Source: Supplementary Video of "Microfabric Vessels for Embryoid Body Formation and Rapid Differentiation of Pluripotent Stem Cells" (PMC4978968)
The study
The authors culture human induced pluripotent stem cells (hiPSCs, line 201B7) in EZSPHERE, a plastic culture vessel whose surface carries many laser-made microwells of uniform size, and test it for three-dimensional culture and neural differentiation.

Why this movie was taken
It is part of the basic description of the vessel. Pre-cultured hiPSCs were dissociated and seeded into the vessel. The text citing the movie describes the standard type (#900, microwells 500 µm in diameter and 100 µm deep) at 400 cells per microwell; that the movie uses exactly these conditions is likely but not stated. It is a single transmitted-light view of several microwells, with no fluorescent marker. Printed text gives 10x, a time lapse of 26 intervals, an incubator set to 37 °C and 5% CO2, and a small clock that appears to run from 00:00:07 to 05:00:07 (about 5 h, so about 12 min per interval). Many of the file's frames are repeats. No scale bar is visible in the first and last frames.

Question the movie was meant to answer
What do the seeded cells do inside the microwells over the hours after seeding, how soon, and how similar are the wells to one another?

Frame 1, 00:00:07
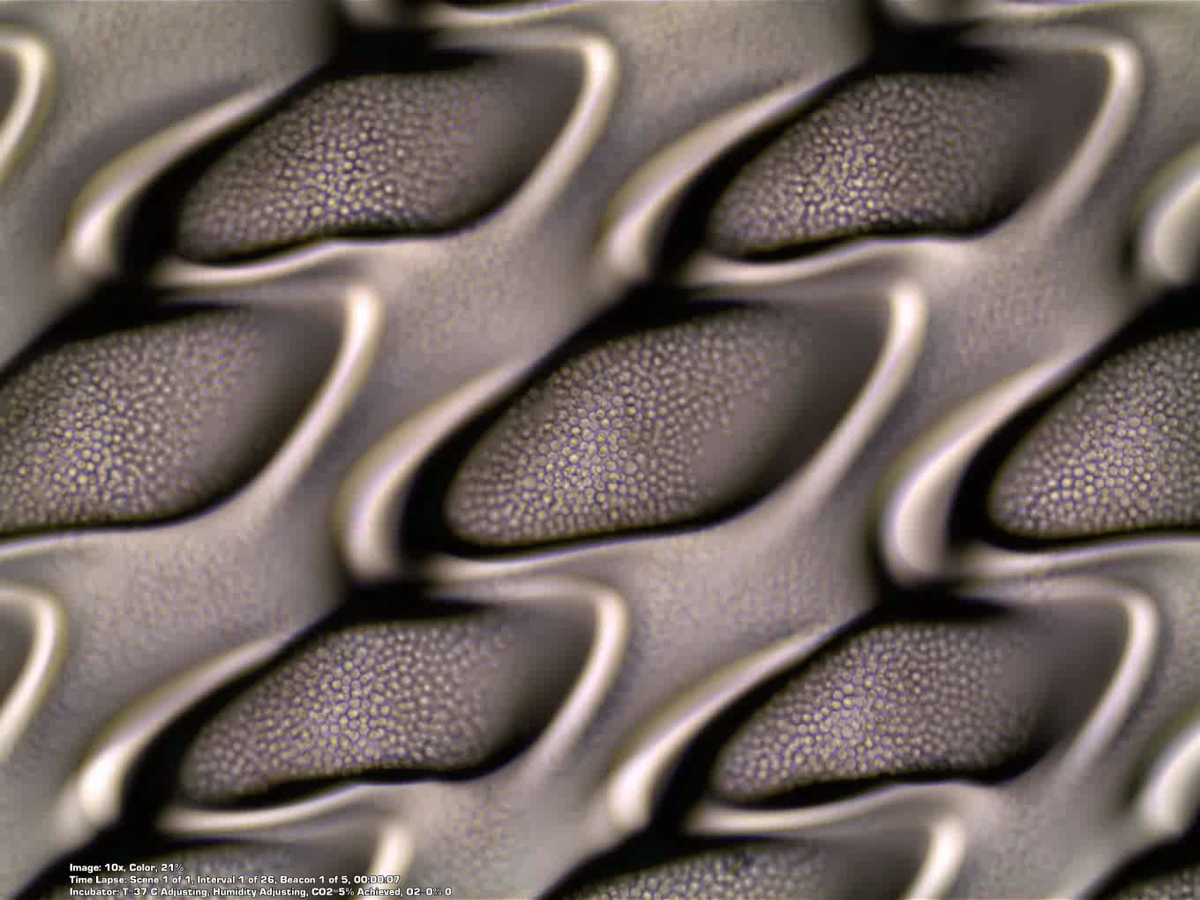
These are dissociated human pluripotent stem cells that have settled into microwells in plastic. In culture, hiPSCs normally live as tightly joined epithelial colonies, held by E-cadherin junctions coupled to a contractile actomyosin cortex. Dissociation breaks those junctions, and isolated hiPSCs are known to be prone to myosin-driven blebbing and to death through ROCK-activated myosin contraction (PMC7217428). Re-forming contacts is therefore the expected route back to a stable state. Where cells grip one another better than the substrate, cadherin adhesion and cortical tension can draw them into a compact aggregate. Each well confines its own population, so the movie tests whether gravity and neighbour contact are enough to start that process, how quickly, and how uniformly.

At the start, the cells are still individuals: each is round, with a distinct outline, and none is visibly spread. They form a granular carpet, crowded in the middle and toward one end and thinning toward the opposite wall, so settling has already brought many into touching distance. Touching does not yet mean adhering, since no smooth common border or compact mass is visible. Roughly 200 to 300 cells can be made out in each complete well, most in the central one, at nearly the same spacing everywhere; shadowed walls probably hide more. The starting points are therefore comparable, not identical. A fine, out-of-focus grain over the ridges may be further cells still above or on them. The incubator reads "adjusting" for temperature, so early behaviour may not reflect a steady 37 °C.

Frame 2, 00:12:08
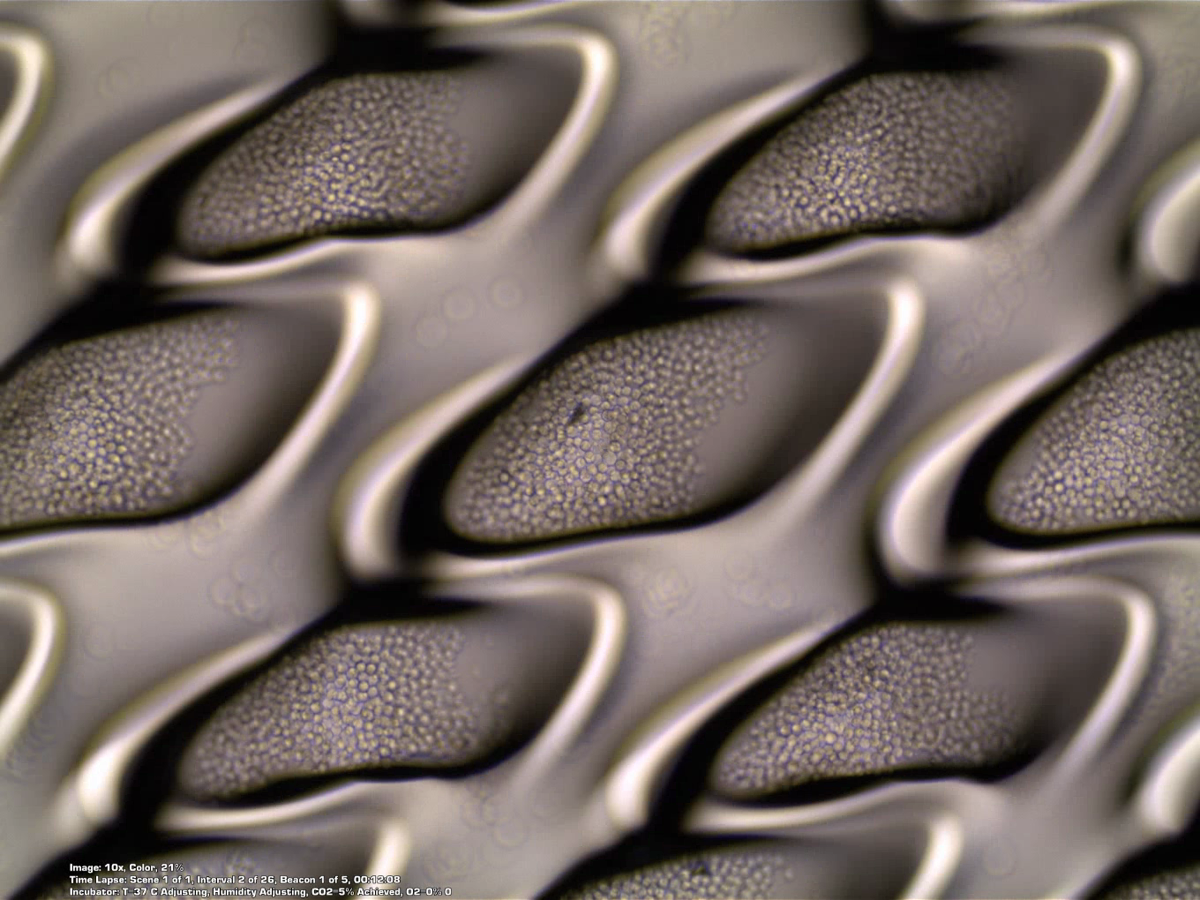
The hiPSCs have begun gathering into continuous sheets within about 12 minutes. In most complete wells the loose fringe of scattered cells has drawn in, leaving a ragged but definite margin with bare floor beyond it. Cells behind that margin sit closer together, yet each remains round and individually outlined, so this is cohesion at most, not compaction. Softer detail in the first frame exaggerates the sharper outlines, but not the shift of the margin.

Cadherins can bind between touching cells within minutes, so early adhesion probably helps neighbours stay together. Rolling down a curved floor or a small fluid current could also pack them, and this interval alone cannot separate these causes.

The wells share the trend but not the detail: the lower right sheet has retreated unevenly, leaving a notch, while the upper right one still reaches near its far wall. The fine grain over the ridges has cleared to a few faint, out-of-focus rings. These are probably loose cells or small clumps above or on the ridges, which suggests that settling is still finishing, though a focus change could explain part of the clearing.

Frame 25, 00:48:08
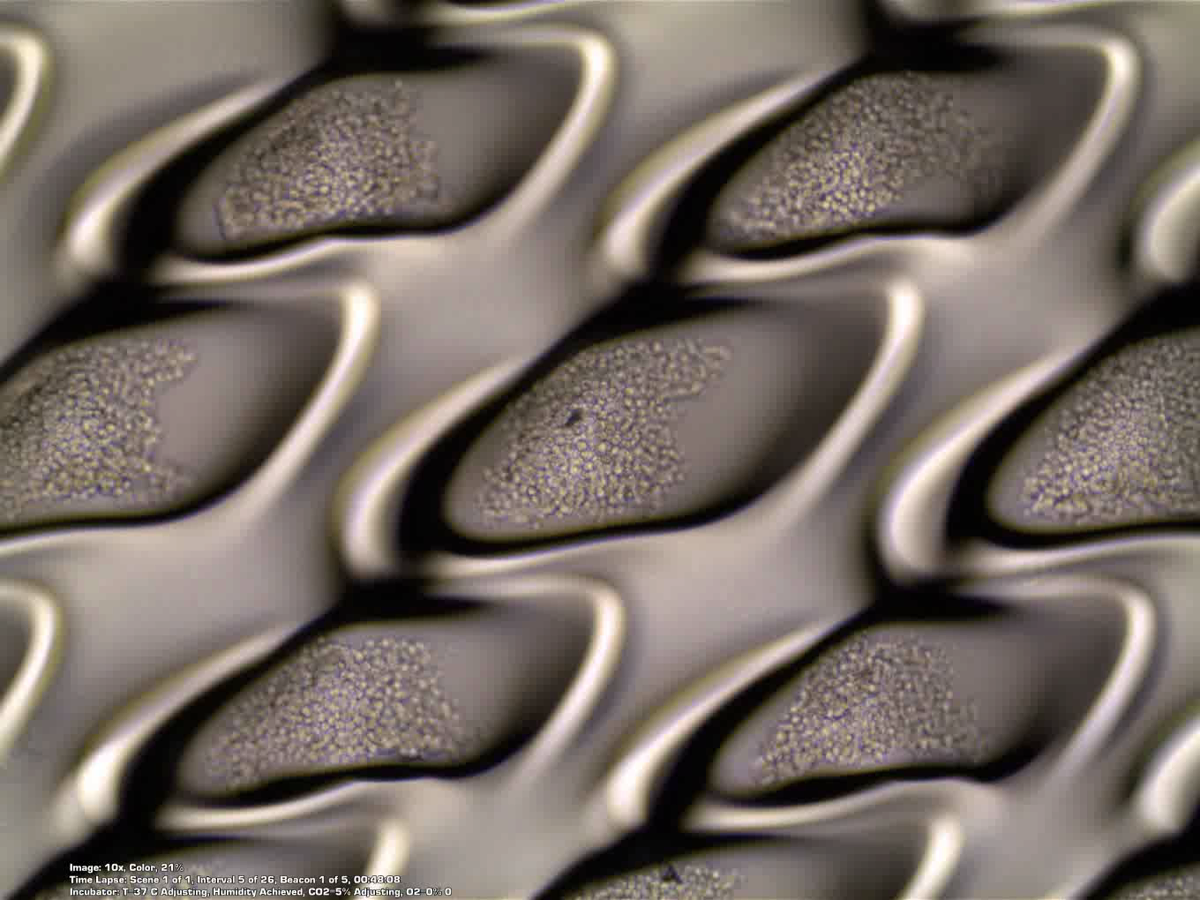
The hiPSCs now behave as cohesive sheets that shrink from their edges, so active cell-cell adhesion is a stronger explanation than settling alone. The free margins retreat first. From about 36 minutes the opposite ends also pull away from the walls they had rested against, most clearly in the upper left well and, further by 48 minutes, in the lower right one. About a quarter of the area covered at 12 minutes has been given up. A one-way fluid current would not draw opposite edges together. Rolling down a curved floor could, but loose cells would be less likely to keep the angular corners and projecting arms seen here.

Cells inside the sheets look less evenly round and their borders are harder to follow, as expected if neighbours are flattening against each other, although blebbing and video compression could also roughen them. Cadherin contacts linked to actomyosin probably transmit the inward pull, with weak grip on the plastic letting the edges slide. The faint rings over the ridges shift about and then disappear, so those few stray cells were loose, but where they went cannot be seen.

The lower right sheet has largely lost its notch, while the upper right one keeps a loose fringe. Neither has yet become a smooth, compact aggregate.

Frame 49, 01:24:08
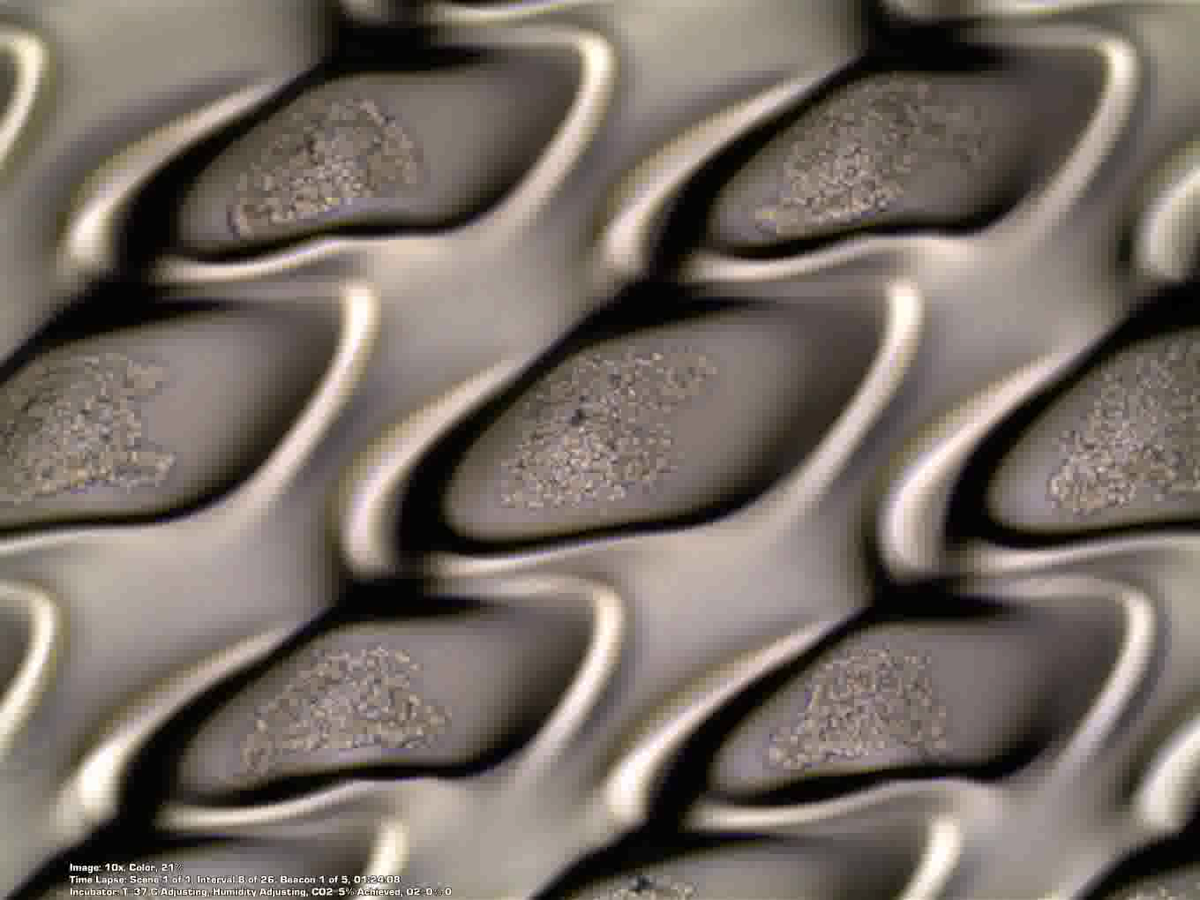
The hiPSC sheets are now contracting as units, with edges drawing in from opposite sides in every complete well. In the central well a dark speck riding in the sheet barely moves while the margins around it close in, so the sheet is shrinking towards its middle, not drifting across the floor. The upper right sheet, slow until now, pulls back from its near wall mostly late in the interval.

Some edges have become concave between protruding corners, notably in the two lower wells. That is the shape expected of a sheet under tension with its corners still held, probably by weak grip on the plastic; uneven loading could contribute. Rolling of loose cells explains it poorly. Cells also look grouped into coarser clumps, consistent with local tightening of cadherin contacts under actomyosin pull, although heavier compression here prevents judging individual borders.

Timing and direction are shared between wells, but shape is not: the upper left margin is rounding, while the central sheet keeps its arm and the upper right its loose fringe.

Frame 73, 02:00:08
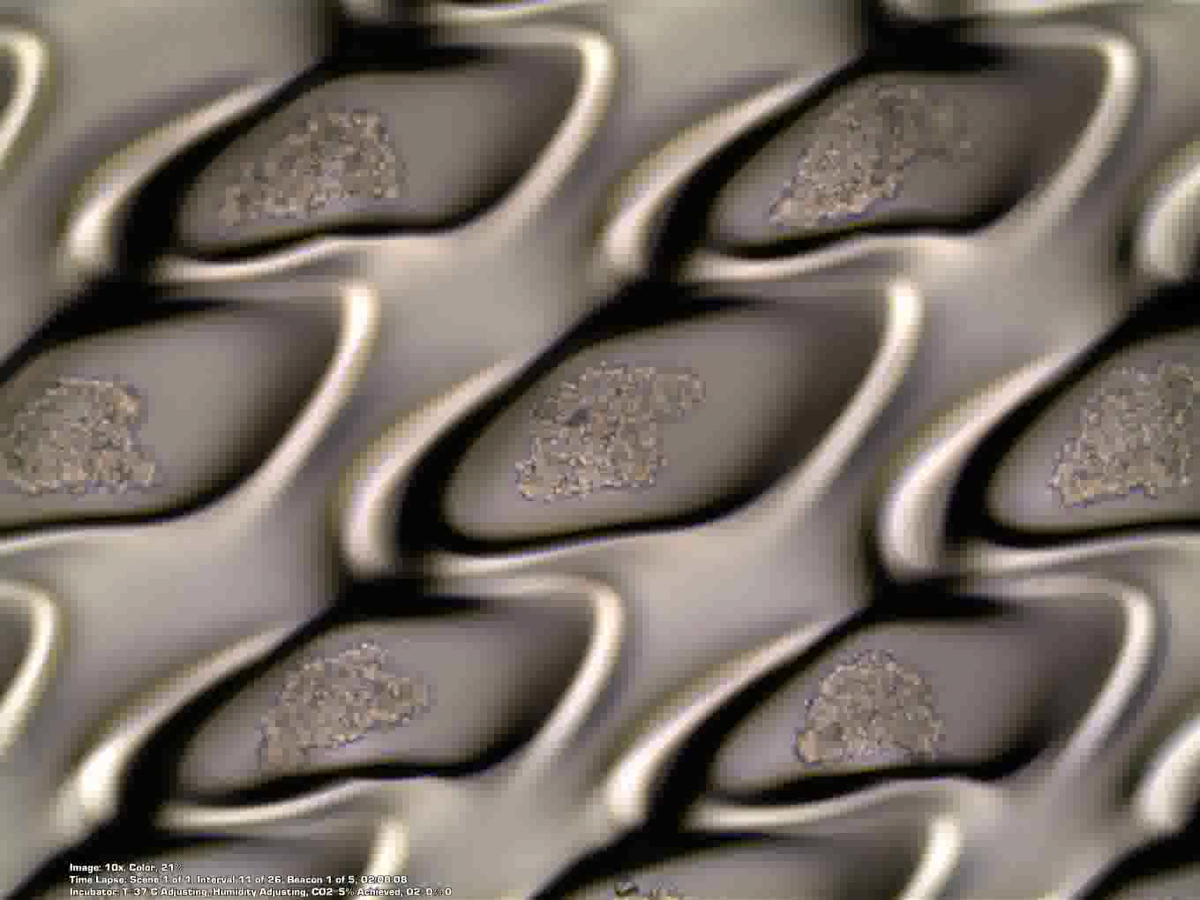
The hiPSC sheets are still contracting, and corners that had lagged behind are now being pulled in, as expected if tension overcomes a weak grip on the plastic. In the partly visible left-hand well, two protruding arms hold until about 01:36 and then retract together by 01:48, making the bay between them shallower. Such a sudden joint step fits the release of local anchors better than steady creeping. The lower right sheet changes from angular to dome-shaped, though its base stays flat.

Covered area falls in every complete well with no obvious shedding of cells, so the cells are probably packing tighter and piling into layers. This single view cannot measure thickness, and some cell death cannot be excluded. The clearer, more continuous margins suggest stronger cadherin cohesion and cortical tension, but the edges remain bumpy, so compaction is incomplete.

The wells share a direction but not a shape: the central sheet keeps a blunter arm and narrows at a waist, the upper left keeps a tapered tail, and the upper right pairs a dense body with a looser fringe. Initial cell layout probably still shapes each aggregate.

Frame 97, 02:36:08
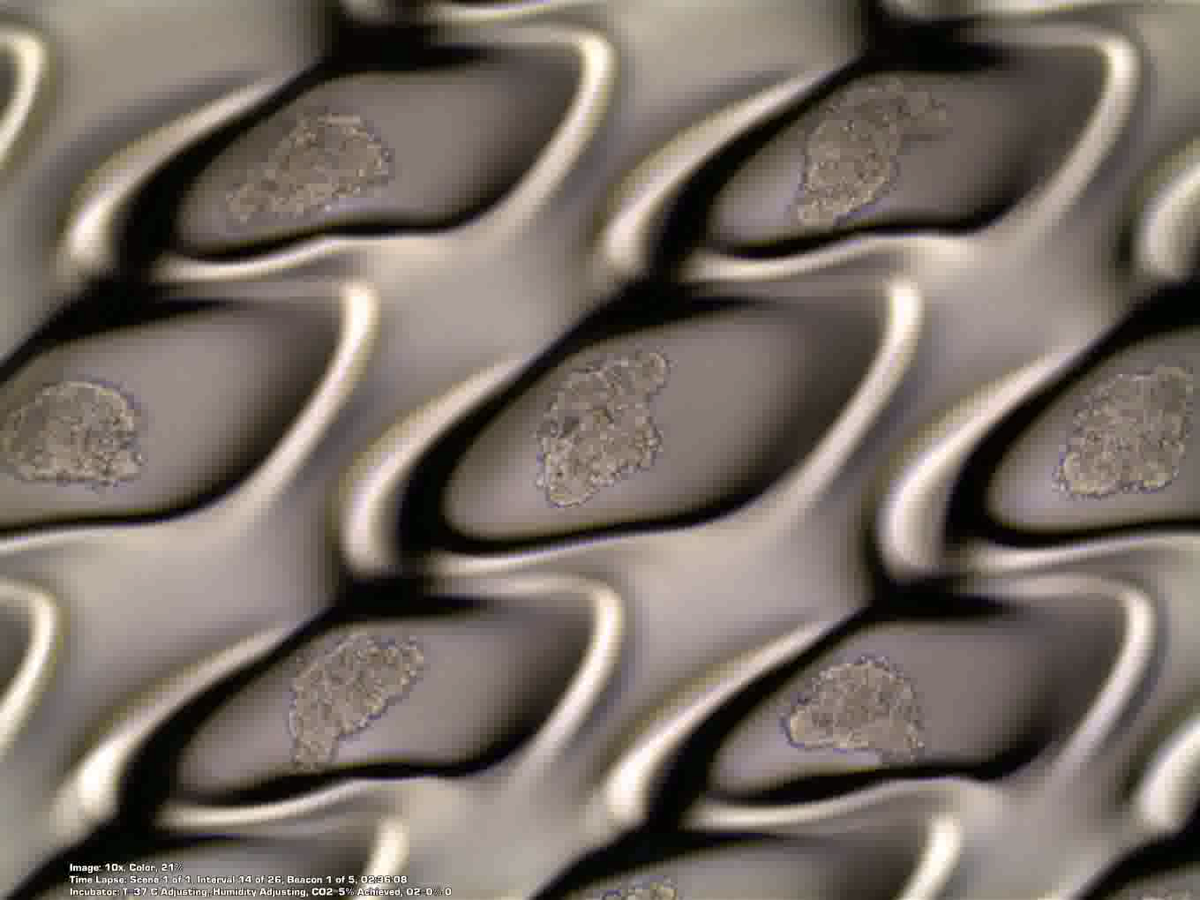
The hiPSC sheets are turning into coherent bodies that change shape as a whole, so tissue-level tension now appears to dominate over individual cell behaviour. In the left-hand well, the bay between the former arms is still open at 02:12 and largely filled by 02:24, as a smooth, continuous rim forms along the upper margin. This suggests that the edge cells are flattening against one another under cadherin adhesion and cortical actomyosin tension, the first local sign of compaction.

Contraction is uneven. The lower left sheet narrows while keeping a tail toward the wall, and the central arm shortens and swings round toward the body. In the lower right well, the mass shifts sideways while one foot lags behind, as expected if most of the underside slips and a few spots still grip the plastic. The upper right body tightens and draws in its fringe, but a thin, loose extension remains. Individual cells are harder to resolve, consistent with tighter packing, though compression contributes.

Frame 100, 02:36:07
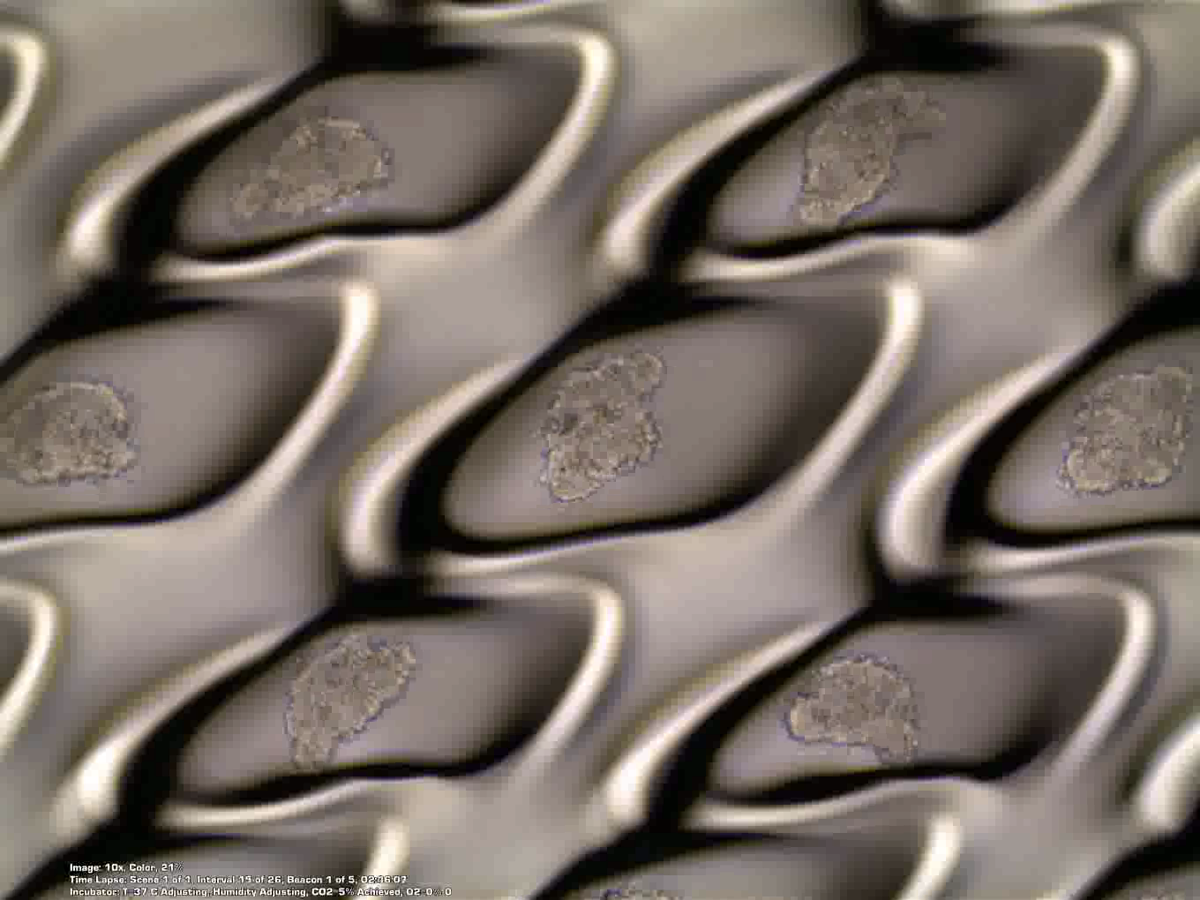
The hiPSC aggregates continue to tighten by small steps over one more interval of about 12 minutes, to about 02:48 (the minutes digits on the overlay are blurred). In the left-hand body the free side retreats slightly and the projecting lower corner is blunted, as expected if cortical tension overcomes the last local grip there. The upper left aggregate's top margin becomes rounder and its tail shortens slightly, while the central arm and opposite lower end both draw inward.

Attachment probably still shapes the result. The lower right mass narrows, but its foot stays near the wall, and the lower left tip retracts while its tail holds. The upper right fringe shortens without being fully absorbed. Bumpy margins in every well show that adhesion has made cohesive bodies, but not yet smooth spheroids.

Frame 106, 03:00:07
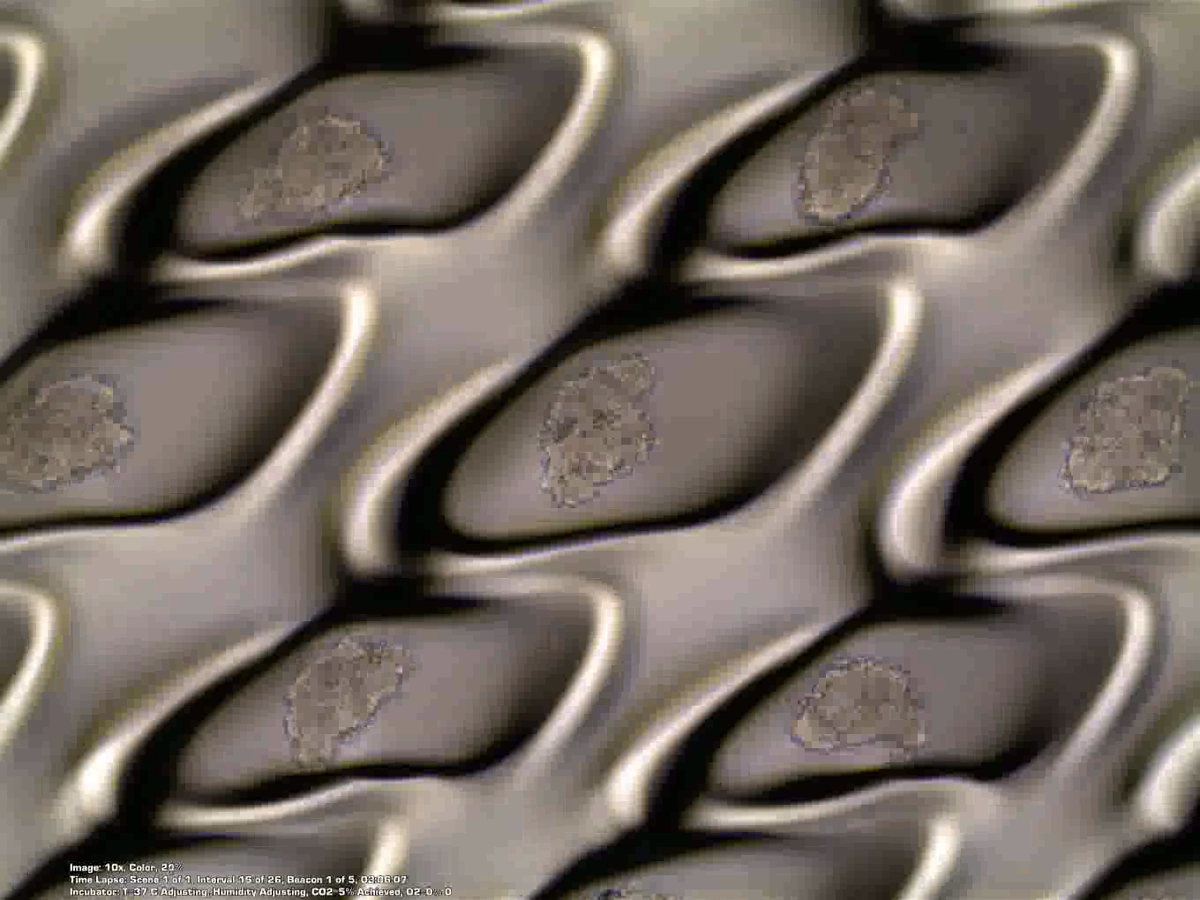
The hiPSC aggregates are rounding up more than shrinking now: outlines smooth and projections are absorbed, while covered area falls only slightly. The lower right mass shows this best. Its trailing foot is drawn up off the near wall into the body, giving a more symmetrical dome with a shallowly arched base between two blunt corners. That fits a last adhesive spot giving way and supports the earlier idea that local grip on the plastic delayed rounding; no cells are seen left behind, since the faint trace by the wall is only a leftover of the previous image.

The left-hand body's lower corner is also drawn up, but not absorbed: it narrows to a nub on the free side, below a shallow notch, while the underside slopes away beneath it. Cadherin cohesion and cortical actomyosin tension, acting like surface tension, would shrink such a projection only as fast as its cells can rearrange. The upper right fringe is pulled in, but a waist separates its dense, smooth-edged body from the looser lobe, so the two parts are probably compacting unevenly. The upper left tail and central arm persist, slightly reduced, and the lower left tail still holds. The wells thus share a process but not yet a shape.

